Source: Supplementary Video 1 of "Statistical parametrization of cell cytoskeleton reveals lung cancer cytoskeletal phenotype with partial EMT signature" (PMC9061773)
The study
The authors treat cultured human lung cancer cells with the growth factor TGFβ1 to induce epithelial–mesenchymal transition (EMT), and use image analysis software to measure how the actin cytoskeleton is organised in fixed and living cells.

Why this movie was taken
It follows one living cell over time, where fixed samples only allow different cells to be compared. Left panel: a single A549 cell stained with SiR-actin, a live-cell dye for actin filaments, shown in false colour; widefield fluorescence, 60x oil objective, 37 °C. Right panel: the Orientational Order Parameter (OOP) calculated from the fibre angles extracted from the image on the left, plotted against hours after EMT induction. A higher OOP means the detected fibres are closer to parallel; fibre length is not counted. The printed clock runs from 12 to 24 h after TGFβ1 addition, with about 13 distinct images, one per hour; each is held for many video frames. The white scale bar's length is not stated for the video (16 µm in the related figure).

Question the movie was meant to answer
Does the arrangement of actin fibres within an individual cell change over time after TGFβ1, and if so, how?

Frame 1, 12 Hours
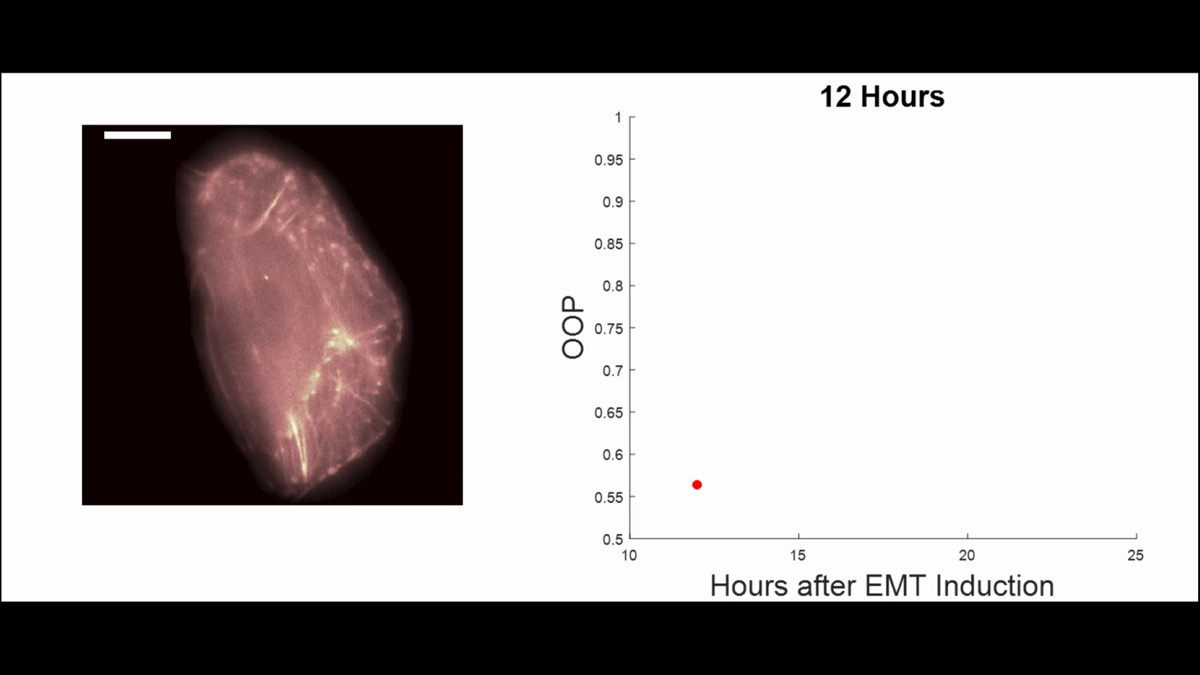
An A549 lung cancer cell is partway through its response to TGFβ1, and its actin is still arranged in separate local systems. Epithelial cells typically keep much of their actin in the cortex and at cell contacts. In other work, TGFβ1 receptors signal through Smad transcription factors and Rho-family GTPases, promoting actin bundles that myosin II contracts and focal adhesions anchor to the substrate. These stress fibres help a mesenchymal cell elongate, pull and migrate. SiR-actin reports filaments, not myosin, adhesions or EMT markers, so the movie probes only how this one cell reorganises its actin.

At 12 h the cell is already somewhat elongated, but few long bundles span it. A short, thick oblique bundle lies near one end and a steeper, tight group at the other, while fine fibres radiate from a dense actin focus near one flank and puncta dot the same side. These puncta could be fibre ends at adhesions or small actin patches. Diffuse signal over the middle probably comes from the thick cell body, where widefield blur could hide thin fibres. The OOP of about 0.56 fits partial alignment: local bundles exist, but they do not share one axis. With no pre-treatment image, how much TGFβ1 has already changed is unknown.

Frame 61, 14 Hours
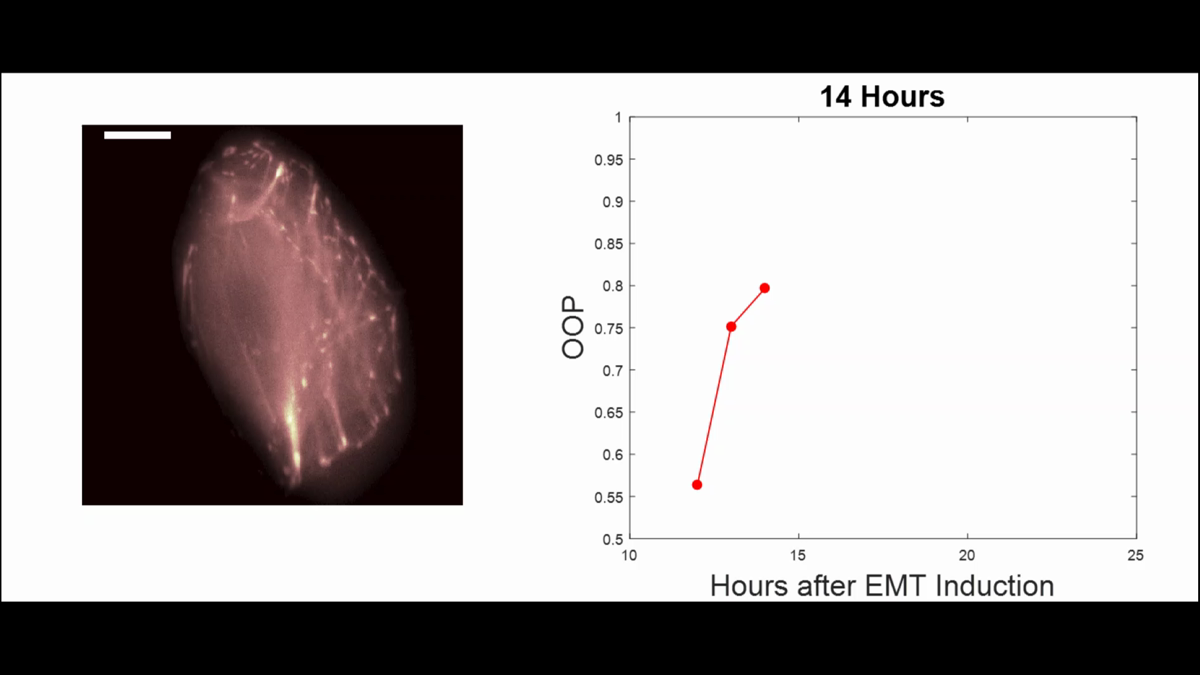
The cell is dismantling its radial actin array and keeping or building bundles that run closer to its long axis. The dense flank focus breaks into scattered puncta by 13 h and leaves only a faint haze by 14 h, and most of its spokes fade. Meanwhile, the tight group at the narrow end condenses into one thick bundle, and short, steep fibres appear along both flanks. OOP climbs from about 0.56 to 0.75 in the first hour, then to 0.80, so losing fibres that pointed in many directions probably contributes as much as new alignment. The oblique bundle at the other end persists and bows into an arc, still off-axis.

Filaments turn over within minutes in other cells, so hourly remodelling is plausible. Myosin II tension probably stabilises bundles anchored at both ends while poorly loaded ones disassemble. Several flank fibres now end in bright spots near the edge, favouring adhesion sites for those puncta, though a focus shift toward the substrate could also sharpen them.

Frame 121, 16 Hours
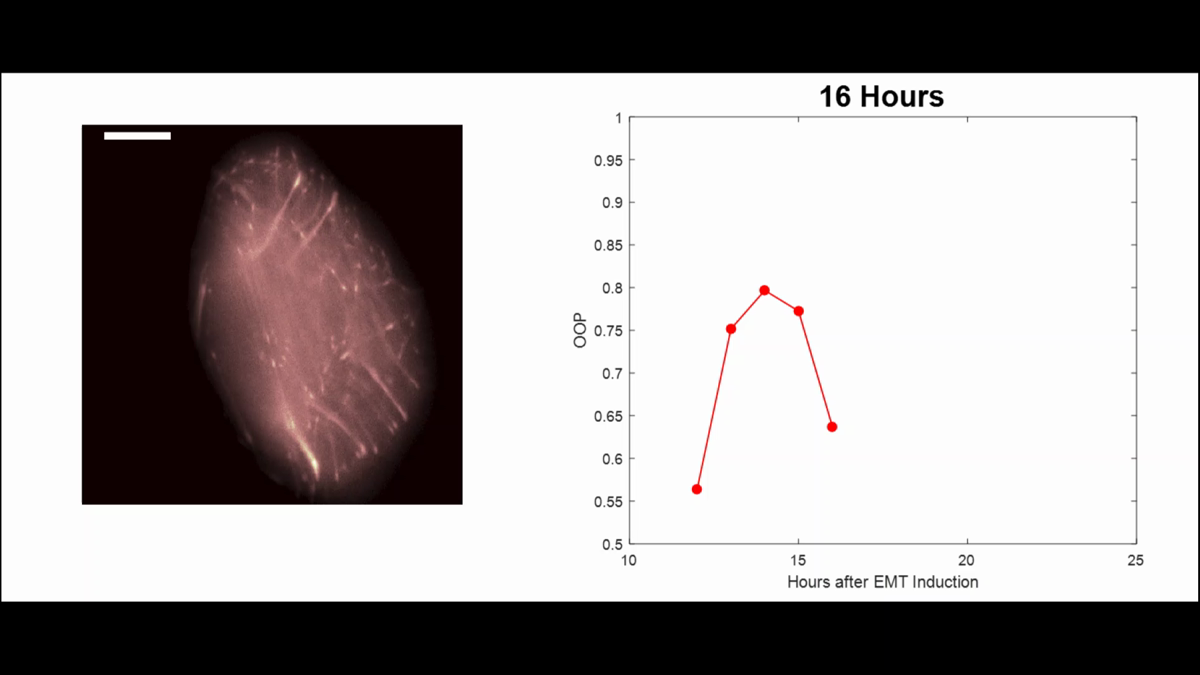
The cell is now building longer anchored bundles, but in two families that lean different ways, so its overall alignment falls even as individual fibres become better formed. At the end with the oblique bundle, a second bundle lengthens from the margin nearly parallel to it, both crossing the long axis, and the earlier arc straightens. Toward the opposite end, flank bundles lengthen and fan outward, and the thick bundle tilts and dims. OOP slips from 0.80 to 0.77, then drops to about 0.64 in the second hour as these directions diverge. The 14 h alignment was therefore not yet a stable state.

Many bundles have one end near the edge and fade inward, resembling dorsal stress fibres, which in other cells grow from focal adhesions by formin-driven polymerisation. Probably local adhesion positions and myosin tension set each family's direction before any shared axis emerges. Faint lengthwise striations in the cell body could be early spanning fibres, or fibres made visible by a focus change, which could also affect the OOP.

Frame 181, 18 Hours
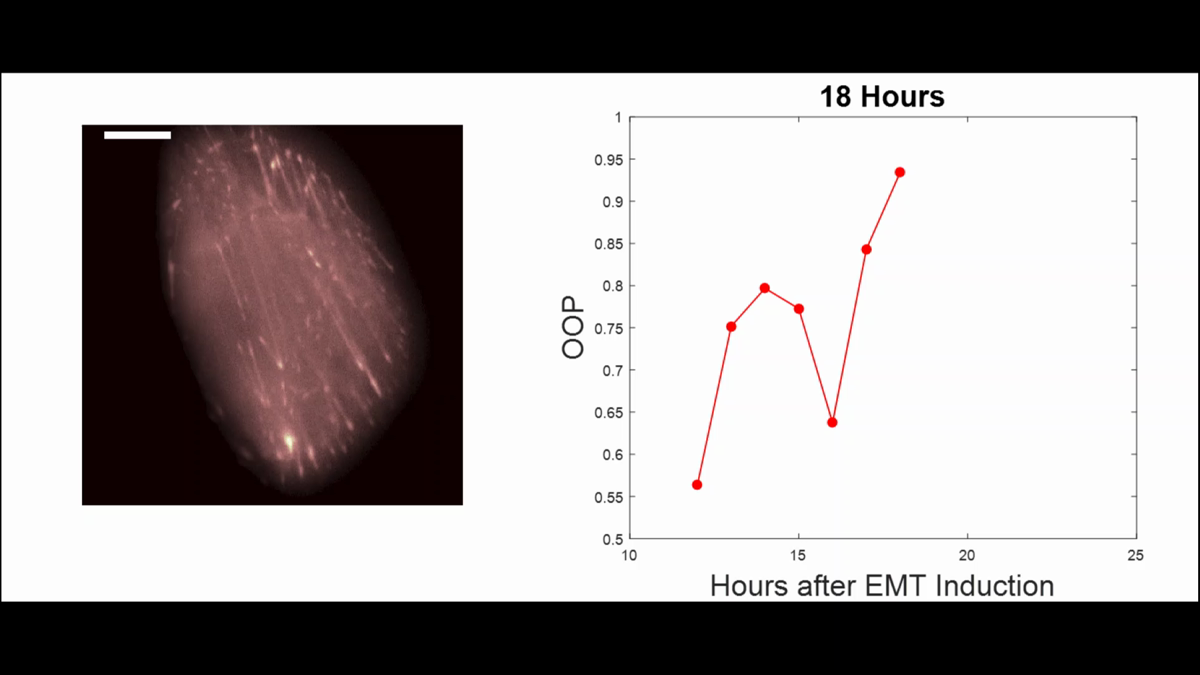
The cell is swinging its oblique fibre family into line with the rest while keeping that family's anchors at the margin. The two bright spots at the outer ends of the oblique bundles stay in place relative to the rest of the actin pattern, but the fibres running inward from them turn by roughly 35–45° in two hours. At 17 h those bundles are sharply kinked and steeper fibres join them; by 18 h straight, near-parallel fibres leave the same spots, and a short transverse remnant lies where the old inner ends were. Meanwhile, a prominent flank bundle lengthens and turns toward the long axis, thin fibres run along the cell body, and the thick bundle at the narrow end shrinks to a bright spot. OOP rises from 0.64 to 0.84, then to about 0.93.

So this alignment did not need the off-axis outer attachments to release. Probably the inner ends lost or changed their links and myosin II tension pulled them toward the shared axis, or new fibres grew from old adhesions; hourly images cannot separate these. Sharper focus could contribute to the lengthwise fibres. Many segments remain short, so high OOP does not mean continuous end-to-end cables.

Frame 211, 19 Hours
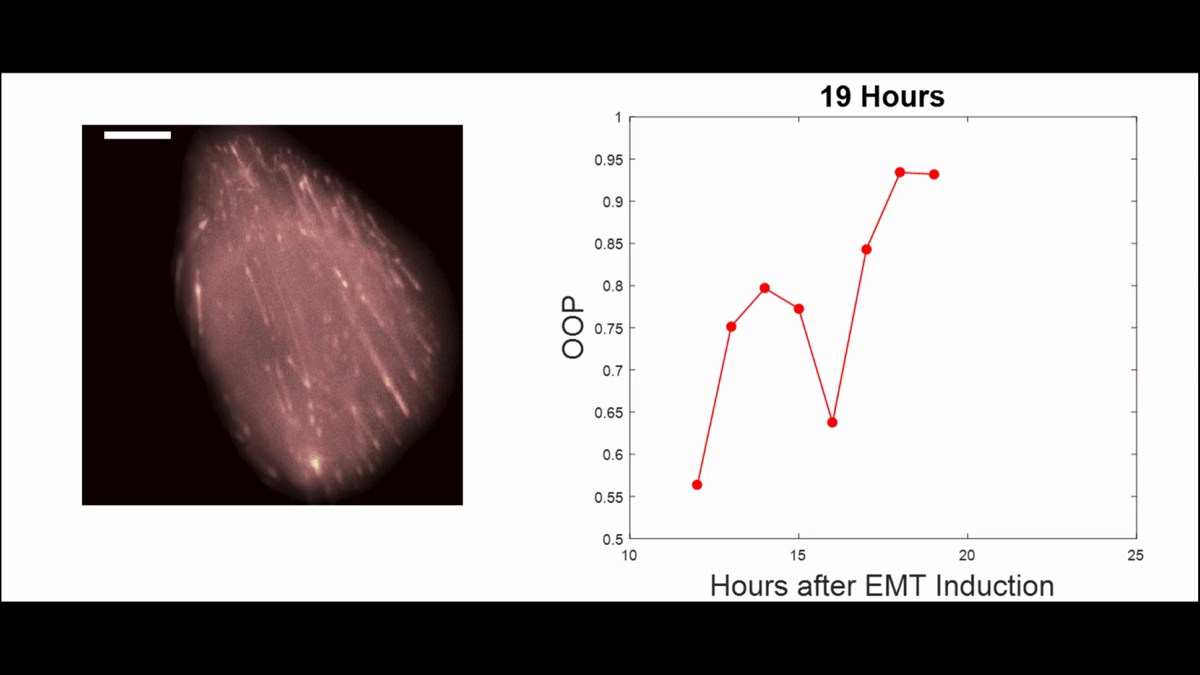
The cell is now holding its aligned array rather than reorganising it. Most long bundles can be recognised an hour later: the prominent flank bundle keeps its angle and bright spots, the thin fibres beside it keep their direction, and the margin spots that anchored the former oblique bundles are still there. OOP barely moves, from about 0.935 to 0.93. The actin pattern shifts as a rigid whole, more like stage drift than migration.

Local changes continue at the edges. The margin of the opposite flank spreads outward by roughly a sixth to a third of the scale bar while a short bundle along it brightens, so this side may be gaining adhesion. That bundle is slightly steeper than its neighbours, one reason OOP stays below 1. The transverse remnant largely disappears, and bright fibres appear close to the broad-end margin.

Persistence probably reflects balanced assembly and disassembly, with myosin tension shared between adhesions that now pull along similar directions. SiR-actin can itself stabilise filaments (PMC12684325), so dye could contribute, although the same cell remodelled quickly between 16 and 18 h. One steady hour does not show that this state is final.

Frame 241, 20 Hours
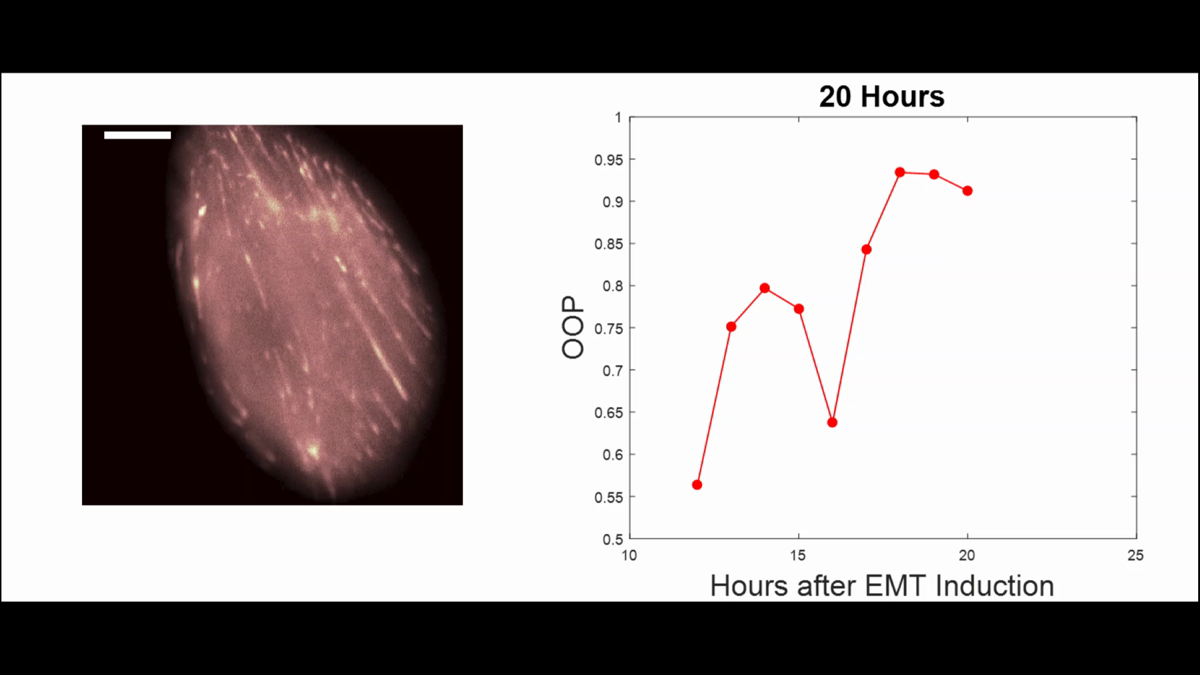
The cell keeps its aligned array while assembling a new actin structure across it. Near the broad end, irregular dense actin forms a crosswise band between the fibres reaching the margin and the thicker cell body, close to where the transverse remnant faded. A long bundle from the margin now runs inward to this band, which may be a transverse arc: in other cells, contractile arcs link to the inner ends of dorsal stress fibres (PMC3718327). The band's blurred edges also allow a loose actin mesh, or actin above the focal plane.

The prominent flank bundle and its neighbours keep their directions, suggesting that their anchors still hold. The cell's width stays almost unchanged: the margin outside these bundles moves only slightly, and the opposite margin stays spread, with bright bundles and spots along it. The new band has therefore not yet visibly drawn the cell in. OOP dips only from about 0.93 to 0.91; the crosswise actin and the steeper bundles of the opposite flank may contribute, although diffuse patches may not register as fibres. High OOP therefore coexists with continuing local assembly.

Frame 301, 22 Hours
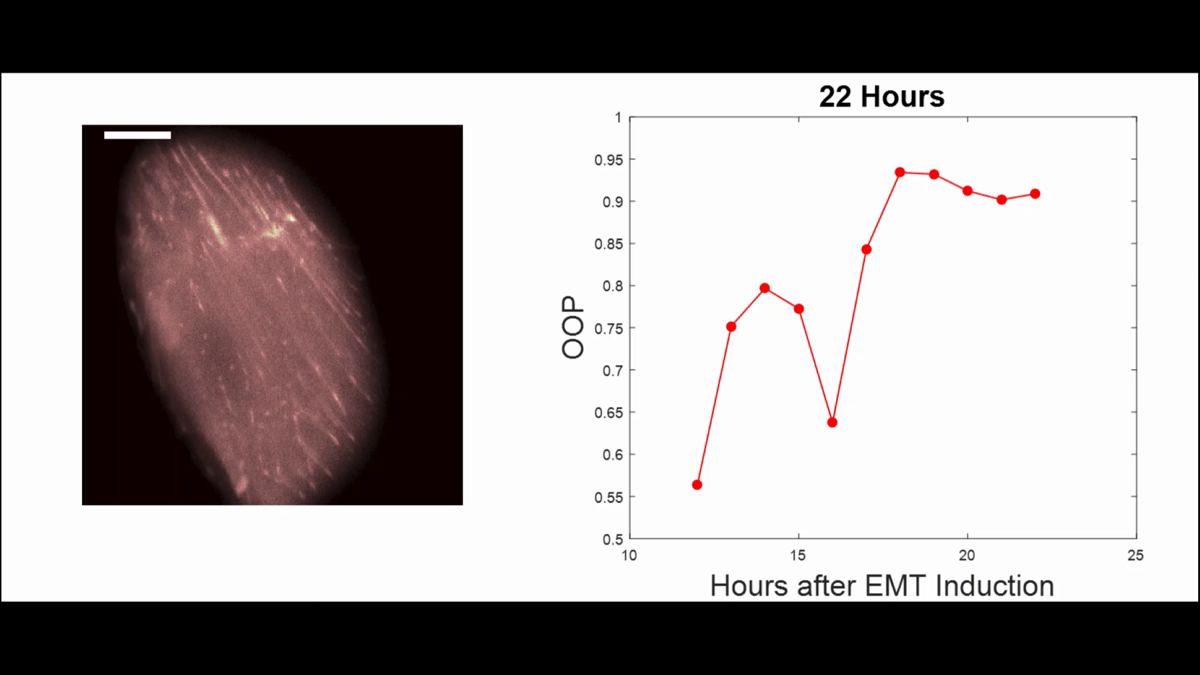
The cell draws in the margin of one flank while shifting actin among its aligned bundles. By 21 h the flank opposite the prominent bundle has retracted along its length, most strongly toward the narrow end, where the cell becomes about an eighth narrower and the margin straightens. The bright fibres along that flank largely vanish in the same hour, and small actin strands stay at the ragged edge. Probably these fibres' adhesions released and tension pulled the edge in, though the images do not show which came first. The prominent flank's margin hardly moves.

Near the broad end, the loose band resolves into a thickened inner segment of the long margin bundle and a compact node nearer the flank, with weak actin between them. Both persist at 22 h, where several near-parallel fibres converge on this zone. This favours a junction where fibre inner ends meet a contractile mesh over a continuous arc.

The prominent bundle thins into dimmer segments by 22 h; bleaching or focus could contribute. OOP stays near 0.90–0.91, but the shared direction has turned by about 6° since 20 h, a change OOP cannot report. Alignment seems to outlast the bundles that first carried it.

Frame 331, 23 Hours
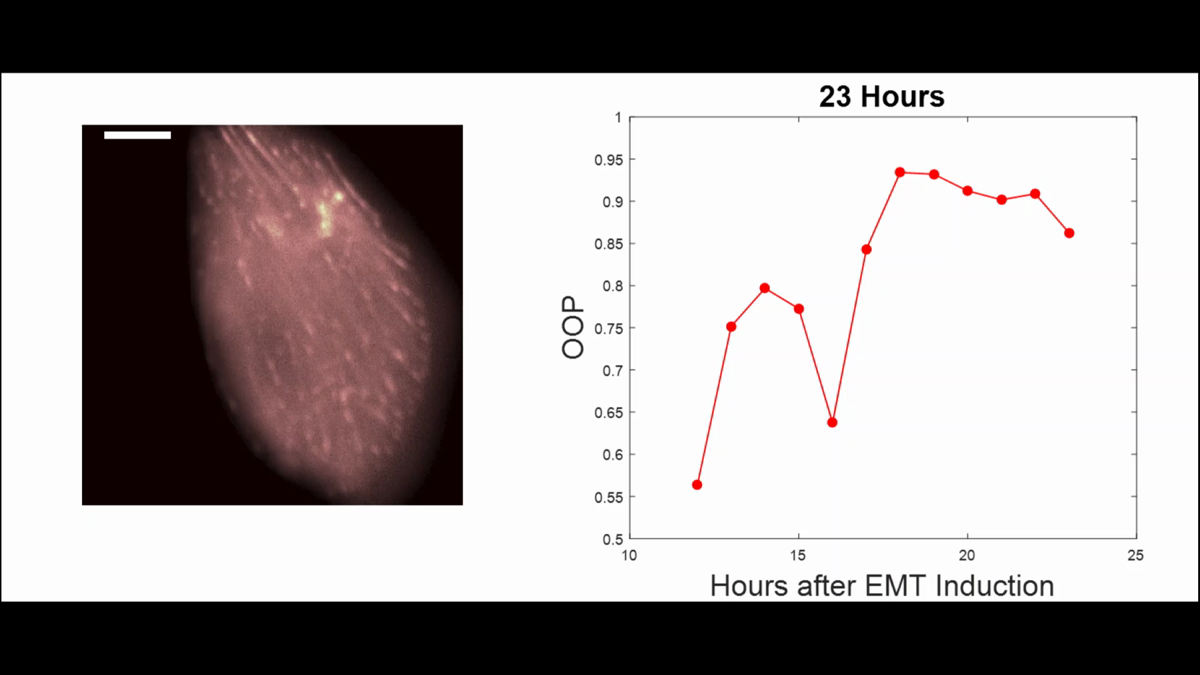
The cell keeps its shared fibre direction, while much of the apparent break-up of its array is uncertain because the image is softer. The flank bundles that were long and thin at 22 h now show mainly as short segments and spots, and the thick lengthwise segment beside the junction becomes a hazy patch. Blur alone would hide many of the finest stretches, but some shortening is probable. The flank node stays dense but stretches inward into a steep bar, so its mesh persists while the fibres meeting it change.

OOP falls from about 0.91 to 0.86, but the fibres that remain clearly resolved are about as parallel as before and point the same way. With fewer of them detectable, the dip is weak evidence for lost order. The narrow-end spot is not visible and the margin there looks rounder; anchor release is possible, but blur could explain both.

Most of the cell's shift moves puncta and junction together, so it is likely field displacement. Relative to them, however, the flank margin lies further out and the opposite margin, toward the broad end, further in, by up to about a third of the scale bar. The cell body may be edging toward the flank.

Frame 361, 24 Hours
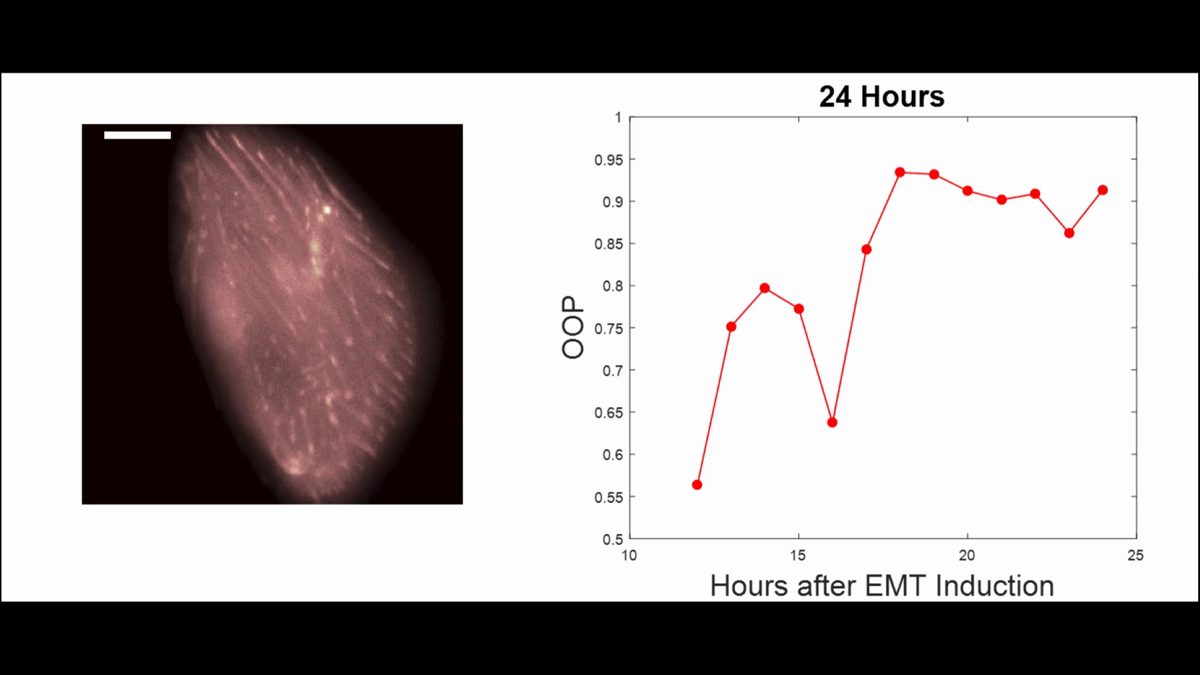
The cell holds its shared fibre direction to the end while its bundles keep remodelling. Thin fibres run lengthwise from the broad end into the cell body, and a comb of short, near-parallel bundles lines the flank, each ending near the edge as expected for adhesion-anchored fibres. The long flank bundles of 22 h have not returned although fibres are sharper than an hour ago, so their shortening is at least partly real. The flank margin still lies further out than at 22 h and the opposite margin further in, so that sideways shift was not just blur. The comb may mark new anchorage along the advancing edge.

A dense actin spot is visible near the narrow end, close to where one lay at 22 h. The flank node dims and draws out into a longer, beaded steep bar, so its mesh is probably loosening or being pulled along the array. OOP returns from about 0.86 to 0.91.

Over 12 h, alignment rose, collapsed, then stayed high from 18 h despite bundle turnover and a small turn of the shared direction. That suggests persistent tension and anchorage guide new fibres. Without an untreated cell, TGFβ1's specific contribution remains unproven here.

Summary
An A549 cell treated with TGFβ1 replaces several local actin systems with one array of near-parallel bundles close to its long axis, then stays aligned while individual bundles come and go. At 12 h the cell holds a dense actin focus with radiating fibres and two short bundle groups (OOP about 0.56). By 14 h the radial array has largely gone and OOP reaches 0.80. By 16 h longer bundles have grown in two diverging families, and OOP falls to 0.64. Between 16 and 18 h the oblique fibres turn by roughly 35–45° about margin spots that stay in place, lengthwise fibres appear, and OOP rises to about 0.93. From 18 to 24 h OOP stays at 0.86–0.93. Meanwhile one flank spreads and then retracts as its bundles brighten and vanish, a dense actin junction forms near the broad end, and prominent flank bundles give way to shorter ones.

In other cells, myosin II tension stabilises loaded bundles while non-contractile ones disassemble (PMC4714978). That probably explains the sorting here, but neither myosin nor adhesions were labelled.

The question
Yes: actin arrangement within this cell changes over time, from poorly aligned to strongly aligned, but not steadily. The 12, 16 and 19 h frames show it best: separate local systems, two conflicting fibre directions, then one shared direction. The 22 and 24 h frames show alignment persisting with different bundles. OOP does not report direction itself: the mean fibre direction at 14 h differs by roughly 15° from that at 18 h, and it turns several degrees more by 22 h. The movie answers the descriptive question clearly for this cell. It leaves open whether TGFβ1 is responsible, because there is no pre-treatment image, untreated cell or replicate, and SiR-actin can itself stabilise filaments (PMC12684325). The 23 h dip coincides with softer focus and is not matched by the clearly resolved fibres, but the fibres visibly reorient between 16 and 18 h.

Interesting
First, alignment collapses at 16 h just before its largest rise, and the oblique fibres then swing while their outer margin spots stay put from 14 to 20 h. If those spots are adhesions, the conflict is resolved at the fibres' inner ends rather than by releasing the outer anchors. I am confident of the pivoting, less so of its cause; the same bundles may swing, or new fibres may grow from old anchors. Imaging paxillin and actin every few minutes, with cutting of the inner ends by laser, would separate these.

Second, alignment outlasts the fibres: bundles prominent at 19 h are largely replaced by 24 h, yet OOP remains about 0.91. Adhesion positions or cell shape may store the axis. I am moderately confident of the turnover, since focus also varies. Photobleaching bundles, or washing out a myosin inhibitor on patterned substrates, would test whether the axis returns.

Third, at 21 h one flank retracts as its bundles disappear, and a dense actin junction sharpens near the broad end before becoming a beaded bar by 24 h. The coincidence of edge and bundle loss is clear; whether the junction is contractile is not, and it may lie above the focal plane. Confocal imaging with labelled myosin II and paxillin, plus laser ablation, would reveal its height and tension and which anchors let go.

